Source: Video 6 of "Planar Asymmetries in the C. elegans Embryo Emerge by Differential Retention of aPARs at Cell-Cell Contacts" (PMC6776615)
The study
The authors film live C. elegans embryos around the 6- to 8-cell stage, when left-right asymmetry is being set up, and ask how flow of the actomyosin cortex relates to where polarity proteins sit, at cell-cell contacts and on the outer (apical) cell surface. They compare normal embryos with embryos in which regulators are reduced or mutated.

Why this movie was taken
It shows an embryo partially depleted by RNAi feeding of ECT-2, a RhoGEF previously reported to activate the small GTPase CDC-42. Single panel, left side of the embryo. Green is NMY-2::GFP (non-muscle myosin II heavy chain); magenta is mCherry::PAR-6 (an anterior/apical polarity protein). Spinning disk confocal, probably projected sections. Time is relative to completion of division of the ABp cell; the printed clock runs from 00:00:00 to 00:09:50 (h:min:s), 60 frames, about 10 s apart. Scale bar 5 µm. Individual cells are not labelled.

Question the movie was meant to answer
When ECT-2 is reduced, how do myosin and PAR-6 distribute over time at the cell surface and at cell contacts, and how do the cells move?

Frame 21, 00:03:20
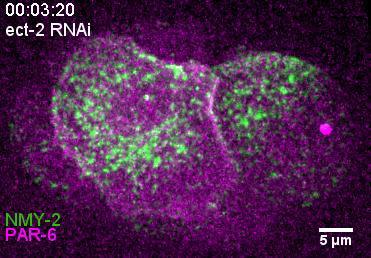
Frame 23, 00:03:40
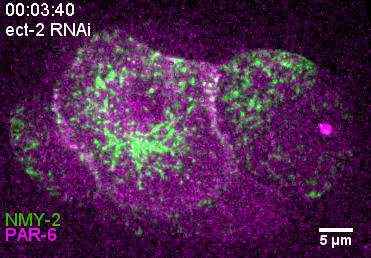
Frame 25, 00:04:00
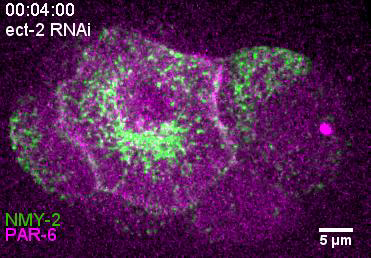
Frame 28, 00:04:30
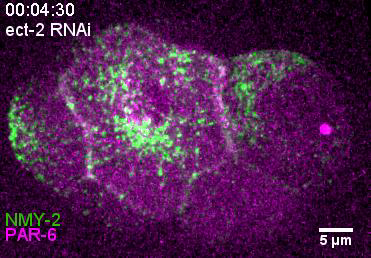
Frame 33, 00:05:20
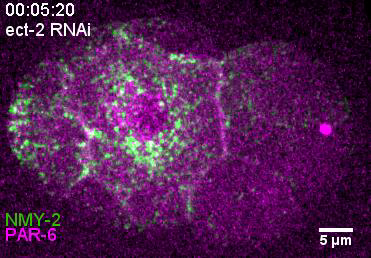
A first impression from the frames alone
PAR-6 gathers beside and over the lopsided myosin arc first, and fills the myosin-poor centre only later. Seen: PAR-6 patches appear along the inner edge of the ring from about 00:04:00, overlapping NMY-2, and the centre becomes clearly PAR-6-rich only at 00:05:30, after the arc's inward movement has stopped. Inference: assembly may have separable steps, with capture or delivery at the contractile arc and then centring or retention. If one flow simply swept PAR-6 inward, the centre should fill while the flow is running.

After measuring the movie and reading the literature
Polarity protein starts off-centre beside the myosin ring
In one worm embryo with reduced ECT-2, the polarity protein PAR-6 builds up first on the front inner side of a myosin ring and only later in its empty middle, much of that late filling being the hole shifting onto an already PAR-6-rich spot, and one normal embryo also brightened at the front first.

What cannot be settled comes first: PAR-6 was not tracked, there is no membrane marker, and the ect-2 evidence is one cell in one movie. The cause is therefore untested, and one test came out partly against my preferred reading.

ABpl, a left-side cell of the early embryo, sweeps surface myosin inward into a ring, inside which PAR-6 collects. The first reader proposed that with reduced ECT-2, PAR-6 gathers at the lopsided arc first and fills the centre only after flow stops, implying two steps.

The order is real in this cell. PAR-6 brightens first on the anterior inner side, reaching half its rise at frame 26 against frame 32 in the hole, or 30 against 33 with a tracked hole. It is not bleed-through, since the brightest myosin lies ventrally and carries less PAR-6.

The claim that filling waits for flow to stop is weaker. Inward flow runs at about 5 um per minute in frames 22-26 and fades by 28, while the fixed centre climbs from +5 to +26 by frame 29. Later, the hole moves 12 pixels anteriorly and 22 ventrally, whereas PAR-6 moves under 3 anteriorly and 12 ventrally. The place where the hole ends up was already rich in PAR-6, at +57 to +82, before it arrived. So much late filling is the hole moving onto PAR-6.

Against this, the original hole site also fills, from +3 to +38, about ten levels of it after inward flow. In one wild-type embryo the centre fills while the hole stays put, with a 40 s delay behind the anterior side in fixed boxes, though hole tracking gives the reverse order. Hence the sequence is not shown to be special to ECT-2 loss. In cdc-42 RNAi the hole stays dim for most frames, but the paper's own Fig. S3B shows one filling.

The paper reports PAR-6 beside myosin crescents, a 50 s lag behind myosin, unmixing and persistence after flow, and shows off-centre PAR-6 in ect-2 stills. It does not report the rim-to-hole order. Zygote work links persistence after flow to membrane-binding stability.

I judge an off-centre delivered domain with a moving hole about 60% likely. A separable second step stays open but is not supported by this movie, because a ring closing inward would also deliver PAR-6 to its rim first (inference). Interest is low.

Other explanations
1. Separable steps, delivery at the arc then centring or retention (about 0.15). For: 30-60 s lag in ect-2; 40 s lag in wild type V1 with fixed boxes; late in-place gain. Against: PAR-6 not highest at the brightest arc; centre starts rising during flow; final hole site already filled; wild type tracked-hole timing reverses the order.
2. Diffusion or membrane exchange from the rim inward, same single step (about 0.15). For: gradual in-place rise; the paper's PAR-6 FRAP half-time of 7 +/- 2 s. Against: not measurable here; such fast exchange makes a long-lived crescent less expected.
3. Membrane folding, curvature or focus (about 0.08). For: no membrane marker, cell rotates and drifts. Against: bright patch lasts more than ten frames and does not follow myosin.
4. Bleed-through or compression (about 0.02). Against: different channel patterns.

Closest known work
PMC6776615 (source, opened) is nearest. Same: cell, markers, PAR-6 beside myosin crescents, lag behind myosin, unmixing. Left as new: only the anterior-rim-before-hole order and the hole's shift toward PAR-6, measured in one ect-2 RNAi cell.
PMC10238861 (opened, passages): zygote PAR proteins are advected at similar short-range speeds; segregation and persistence after flow depend on membrane-binding stability. Differs: one cell, no ring.
PMC5563072, PMC9799973, PMC3583717: abstracts only; distinct aPKC assemblies, ECT-2 with flow in the zygote, and apical flows in gastrulation. Five searches found no paper describing the rim-first order; that is a limited search.

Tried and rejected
- My earlier idea that low CDC-42 leaves the centre permanently unfilled: rejected as a general claim. In V4 the hole is +1 to +12 at most sampled frames against up to +39 at the rim, but reaches +21 at frame 40, and Fig. S3B shows a cdc-42 hole that turns magenta.
- My earlier claim that wild type has no edge-before-centre delay: withdrawn. It rested on hole tracking before a clear hole existed; fixed boxes give a 40 s delay. Fixed boxes were placed after looking, so neither is decisive. Wild-type quadrants also differ: dorsal half-rise 15, ventral 17, posterior 20, so not every rim side leads equally.
- The first PAR-6 centroid used a window tied to the hole, which could bias it; repeated with fixed windows.
- Bleed-through, spliced frames and saturation rejected.
- First flow script failed, replaced.
- V7: modest hollow, 163-180 against about 210, frames 28-30, no consistent filling.

